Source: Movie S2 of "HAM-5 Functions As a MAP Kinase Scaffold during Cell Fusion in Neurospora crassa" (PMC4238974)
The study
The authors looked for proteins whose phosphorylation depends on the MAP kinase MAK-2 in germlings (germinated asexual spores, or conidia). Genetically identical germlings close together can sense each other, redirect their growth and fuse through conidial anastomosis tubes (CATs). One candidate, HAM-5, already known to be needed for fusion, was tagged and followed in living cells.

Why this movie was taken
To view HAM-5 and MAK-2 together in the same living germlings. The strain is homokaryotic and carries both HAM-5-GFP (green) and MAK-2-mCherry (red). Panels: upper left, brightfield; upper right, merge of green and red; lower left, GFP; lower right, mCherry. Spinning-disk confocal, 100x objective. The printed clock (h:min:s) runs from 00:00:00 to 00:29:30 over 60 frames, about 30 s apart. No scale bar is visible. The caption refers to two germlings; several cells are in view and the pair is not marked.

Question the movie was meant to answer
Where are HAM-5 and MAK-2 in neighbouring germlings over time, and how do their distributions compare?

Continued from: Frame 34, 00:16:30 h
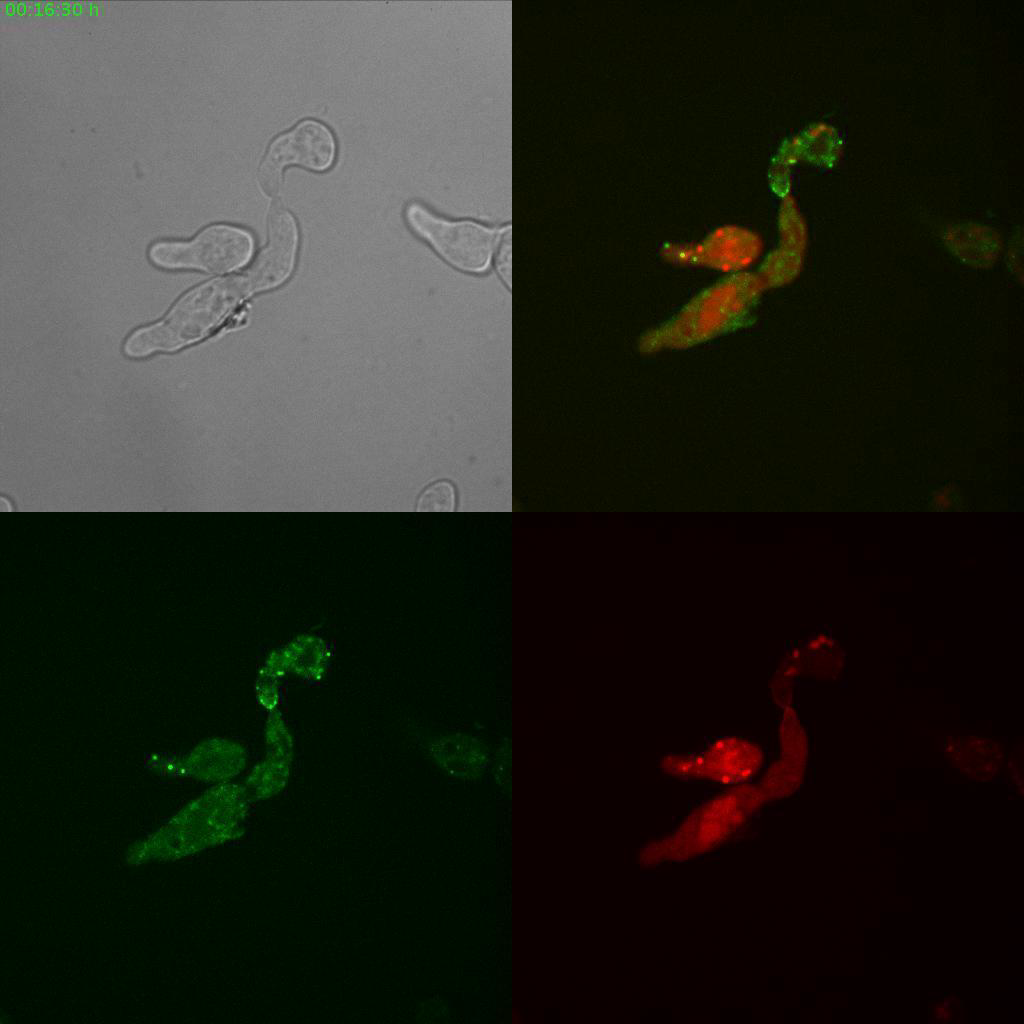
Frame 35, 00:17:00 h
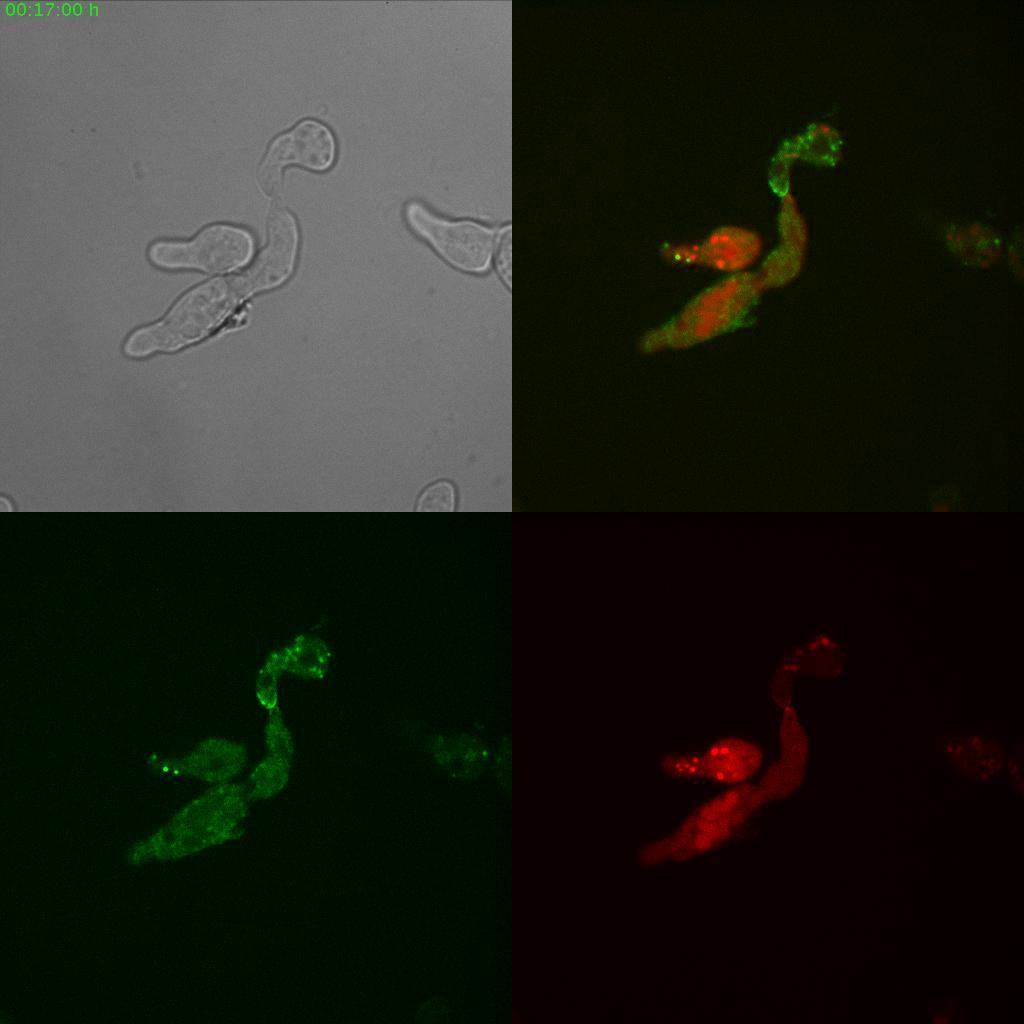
The upper germling remains in its HAM-5-assembled phase, now about two and a half minutes old, while the large partner stays mostly diffuse, so no new HAM-5 handover has begun. HAM-5 lines the upper tip more continuously and is strongest against the contact site, with puncta still along the tube and around the spore body. The lined tip surrounds a darker, HAM-5-poor interior where dim MAK-2 persists; this may be a nucleus, though a slight focus change could also sharpen the cortical outline.

MAK-2 brightens again at the contact, at the apex of the large germling's tip and just beyond the HAM-5 cap. As at 9:00, MAK-2 is thus seen in the large tip before HAM-5, possibly the first sign of its next phase. The cells are so close here that some of the spot could belong to the upper one.

The brighter MAK-2-mCherry bodies shift within 30 s in the upper cell and the neighbour, fitting mobile vacuoles. MAK-2-mCherry still drops sharply across the contact, so cytoplasmic mixing remains undetected.

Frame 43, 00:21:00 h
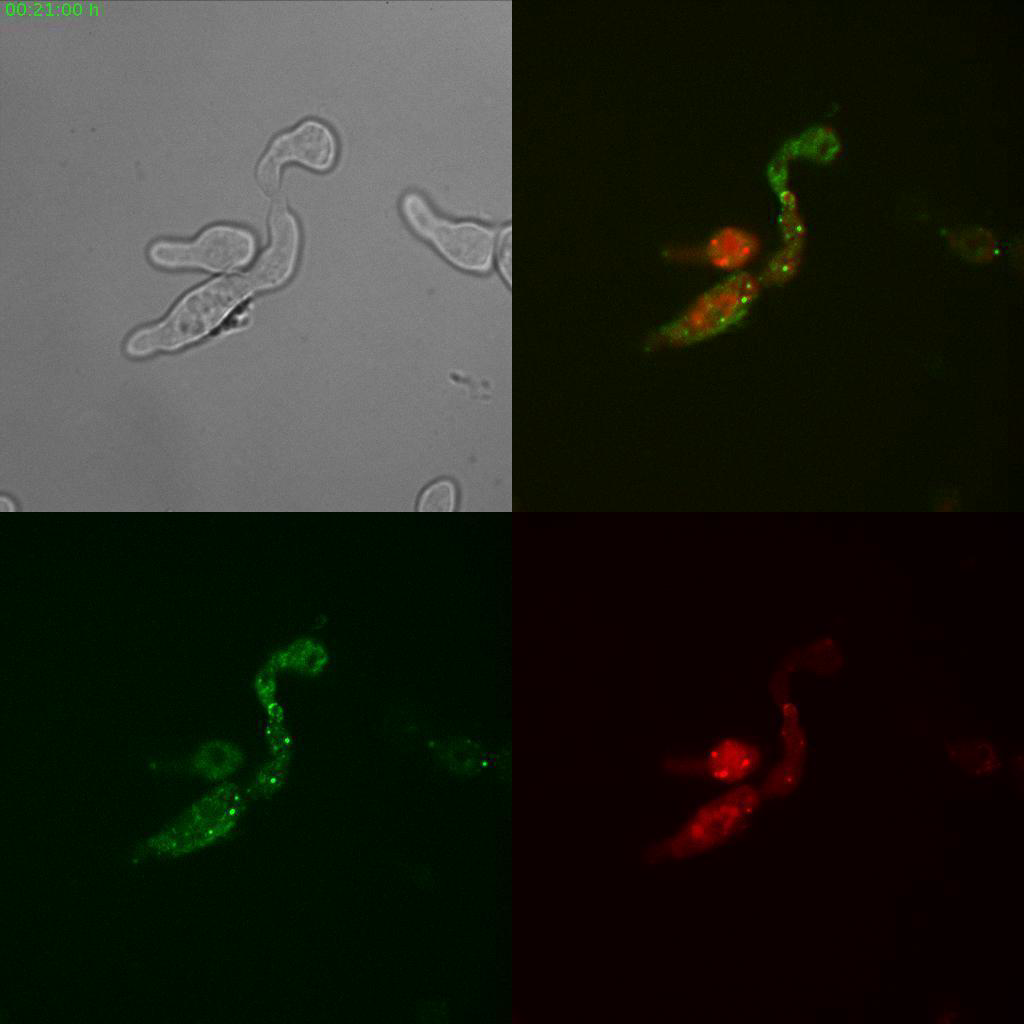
HAM-5 has handed over again, so the alternation continues about seven minutes after apparent contact. The upper germling holds its lined tip until about 18:30, when a HAM-5 arc appears over the large tip. By 19:00 the large germling has puncta in its tube, and by 20:30-21:00 bright ones stud its tube and spore body while the upper cell is mostly diffuse and patchy. The large cell's previous assembly began at about 10:00-10:30, so this cycle again took about 8 minutes. Focus drifts here, but the large cell's puncta are also present at 19:30, when the neighbour's tube and puncta are sharp, so the switch is real.

MAK-2 led this phase too: its cap at the large tip grew from 17:00-17:30, about a minute before the HAM-5 arc, and from 18:30 it rims the tip together with HAM-5. A few spots in the tube and spore body also match HAM-5 puncta. This strengthens the case for a shared complex beyond the contact site.

The large spore body's vacuoles become more conspicuous, partly perhaps through focus. MAK-2-mCherry remains dimmer in the upper cell, giving no evidence of cytoplasmic mixing.

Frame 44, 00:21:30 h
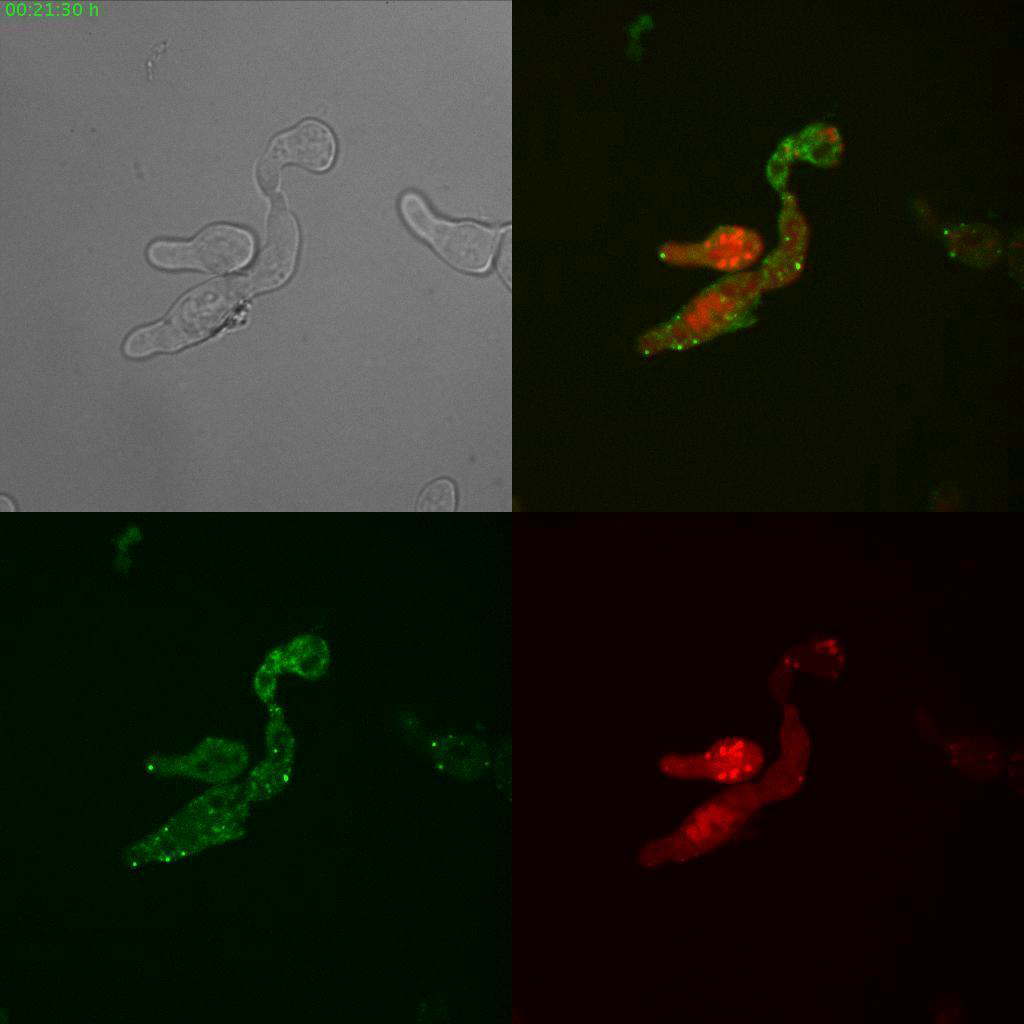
The large germling stays in its HAM-5-assembled phase and the upper one in its diffuse phase, so no handover has begun. Most of the difference comes from a deeper or shifted focal plane: the neighbour's tube sharpens and regains its HAM-5 tip spot. Puncta now visible along the edge of the large cell's opposite end therefore need not be new, but they fit a cortical, cell-wide assembly.

MAK-2 no longer shows the ring at the large tip, and its tube looks nearly uniform apart from a spot at one HAM-5 punctum. The ring had lasted about two and a half minutes, and HAM-5 at the contact dims in the same frame, so both have probably just left the focal plane.

In the upper cell, diffuse HAM-5 surrounds rounded voids in the tube and spore body, probably nuclei or vacuoles. Bright MAK-2-mCherry bodies, probably vacuoles, come into view there, but its cytoplasm stays dimmer than its partner's, so mixing remains undetected.

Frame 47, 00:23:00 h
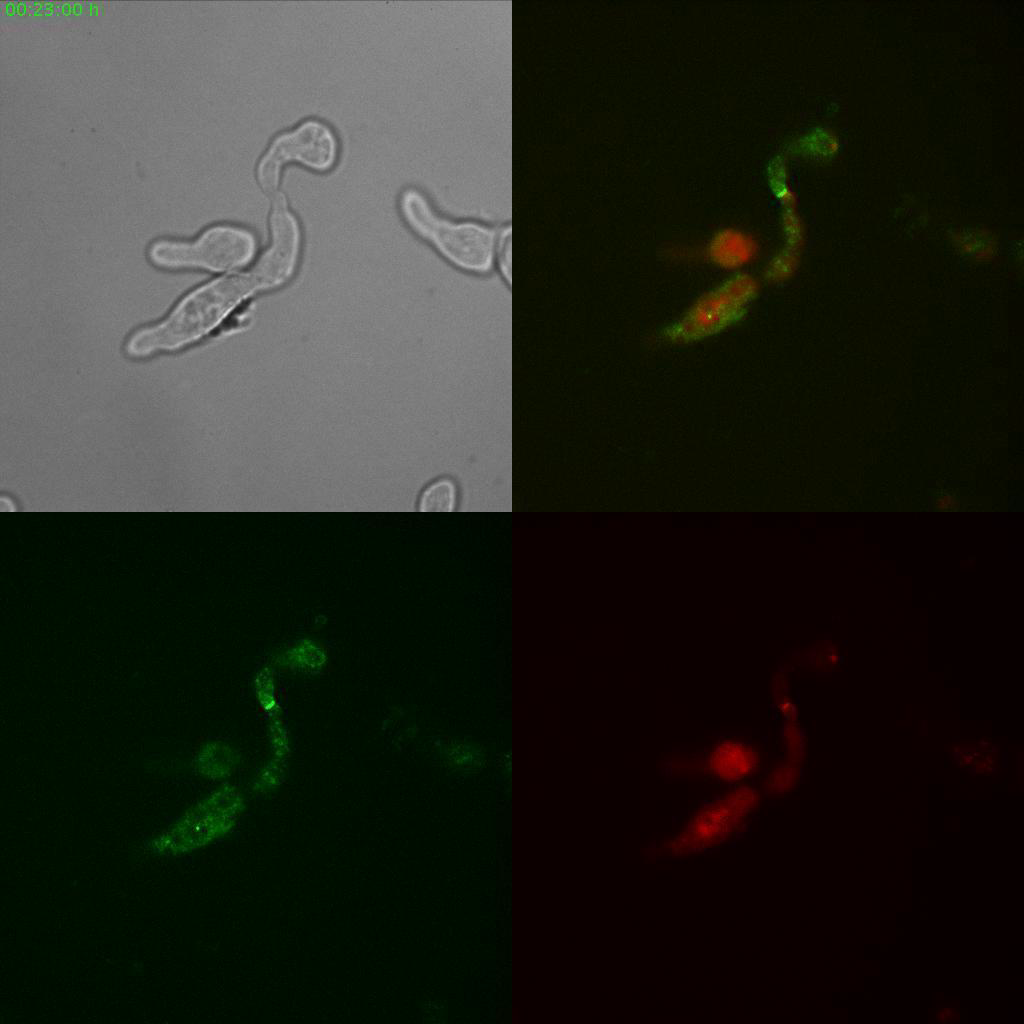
HAM-5 is handing over again, back to the upper germling. A short bar at the contact by 22:00 brightens into a dense band across the upper tip by 23:00, while the large germling's bright tube and spore-body puncta dwindle to one obvious spot and faint mottling. The upper cell's last assembly began near 14:30, so its cycle is still about 8 minutes, now well after apparent contact. The focal plane jumped just after 21:30, so the missing puncta at the large cell's opposite end and in the neighbour say nothing; the handover itself unfolds from 22:00 on, with focus fairly steady. The upper tube and spore body remain mostly diffuse or finely mottled, suggesting that assembly starts at the contact and spreads later.

MAK-2 forms a compact spot at the contact, brightest at the large germling's apex and meeting the edge of the HAM-5 band. It sits where the MAK-2 ring was at 21:00, so it may be what remains of the large cell's phase rather than new recruitment by the upper one. MAK-2-mCherry stays dimmer in the upper cytoplasm, so mixing remains undetected.

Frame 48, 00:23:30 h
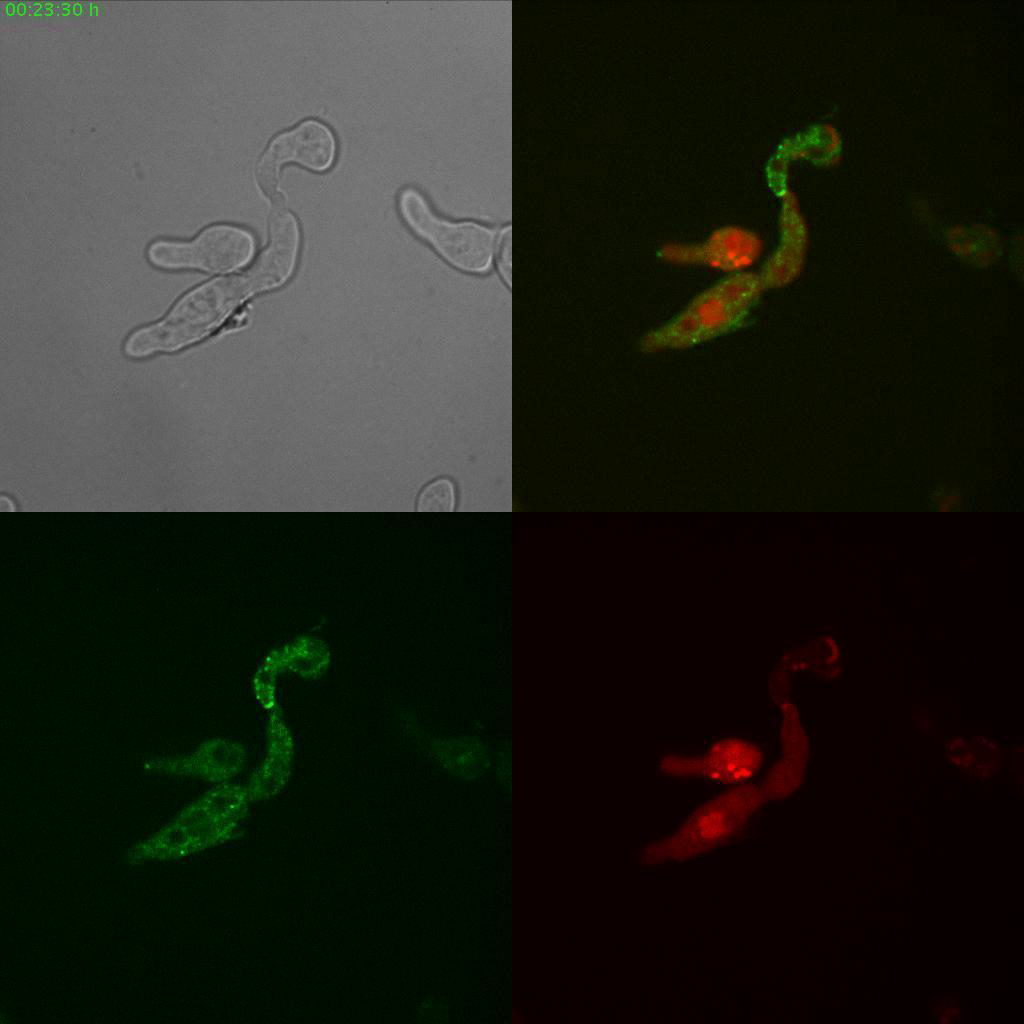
The upper germling's HAM-5 assembly now extends well beyond the contact. The dense band has given way to separate puncta lining the tip and both sides of the tube, with more toward the spore body. The focal plane has shifted back, since the neighbour's tube and HAM-5 tip spot are sharp again, so this 30 s change alone cannot show spreading from the contact; puncta may already have been present at 23:00, out of focus. At a similar plane at 21:30, however, the upper tube was mostly diffuse, while the large germling's tube and opposite end carried puncta. That large cell is now mainly diffuse with a few spots, so the handover is real.

MAK-2 faintly outlines the upper tip and tube, but its compact contact spot is no longer distinct, so that co-recruitment was brief or focus-dependent. The curved MAK-2-mCherry rim in the upper spore body is probably vacuolar. The upper cytoplasm remains dimmer, so mixing is still undetected.

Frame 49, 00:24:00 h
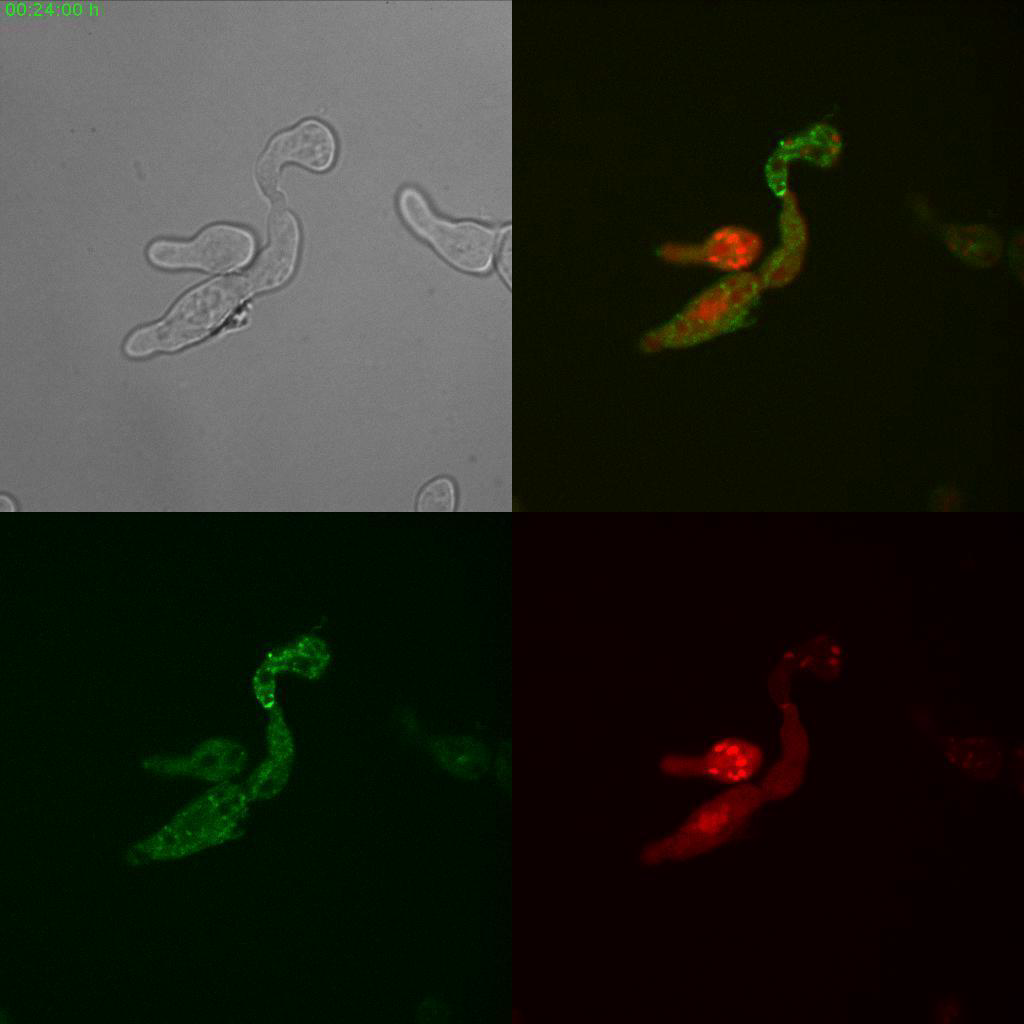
The upper germling remains in its HAM-5-assembled phase, now about two minutes old, and the large partner remains mostly diffuse with fine mottling, so no new handover has begun. HAM-5 now forms a brighter cup around the upper tip, strongest against the contact, with puncta still along the tube and through the spore body. The neighbour has lost its HAM-5 tip spot, so focus has probably shifted slightly, and this cup need not be newly recruited protein.

MAK-2 again shows a tiny point at the contact beside the HAM-5 cup, while most other HAM-5 puncta have no clear MAK-2 match.

In the upper spore body, the curved MAK-2-mCherry rim has given way to separate bodies, some apparently filling gaps in HAM-5. Such bodies also look rearranged in the neighbour and the large cell, fitting mobile vacuoles, although focus contributes. MAK-2-mCherry still drops sharply across the contact, so cytoplasmic mixing remains undetected about ten minutes after apparent touching.

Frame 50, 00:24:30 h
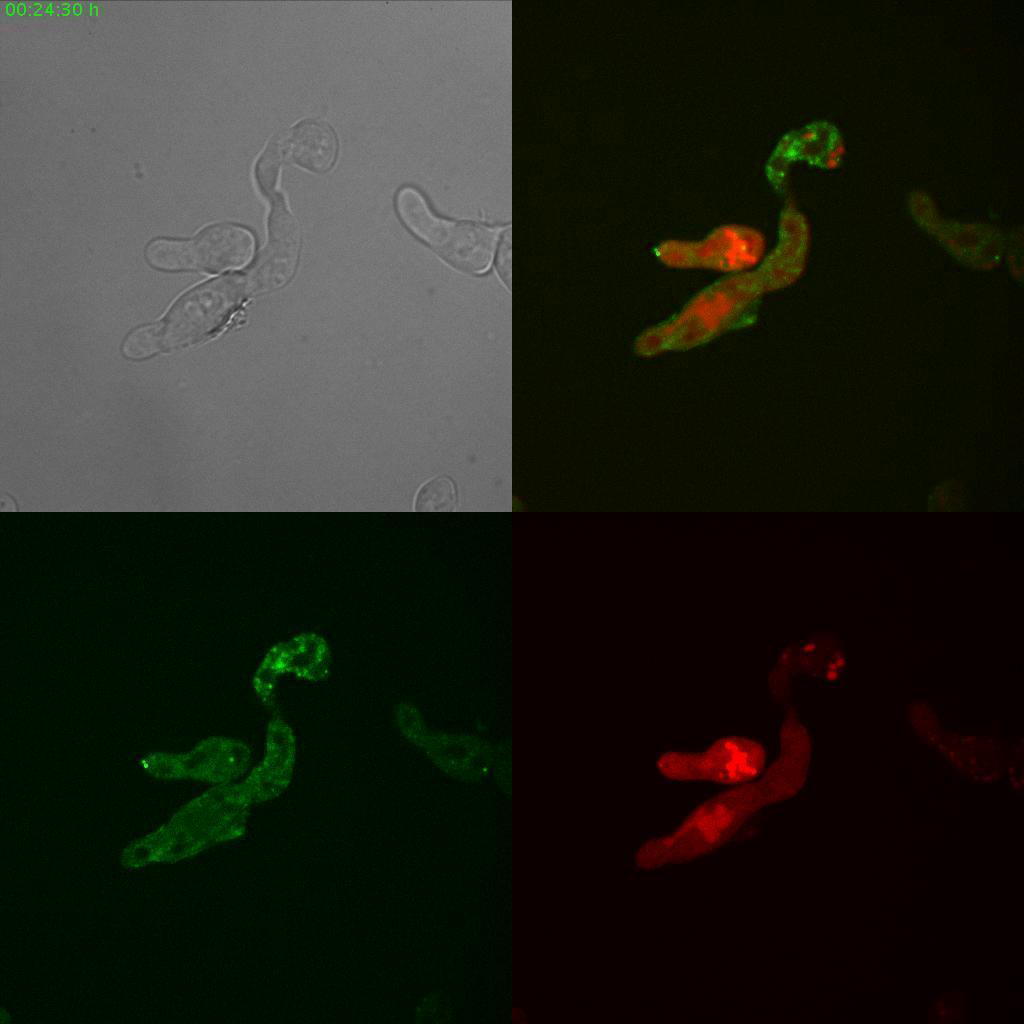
The upper germling is still in its HAM-5-assembled phase, about two and a half minutes after the handover began, and its partner is still largely diffuse. Puncta and brighter patches remain along the upper tube and around its spore body. The cup against the contact has gone, but so has most signal at that narrow junction, and the brightfield outlines and the neighbour's returning HAM-5 tip spot show that the focal plane has moved. The loss is therefore not evidence of disassembly or of fusion.

In the large germling, this plane shows a thin, faint HAM-5 outline with few bright puncta, so the diffuse phase probably still leaves some HAM-5 at the cortex. A rounded void in HAM-5 at its opposite end retains MAK-2, as expected of a nucleus.

MAK-2's point at the contact is also lost from view, and none of the upper cell's HAM-5 puncta has a clear MAK-2 match. The upper cytoplasm remains dimmer for MAK-2-mCherry, so mixing is still undetected.

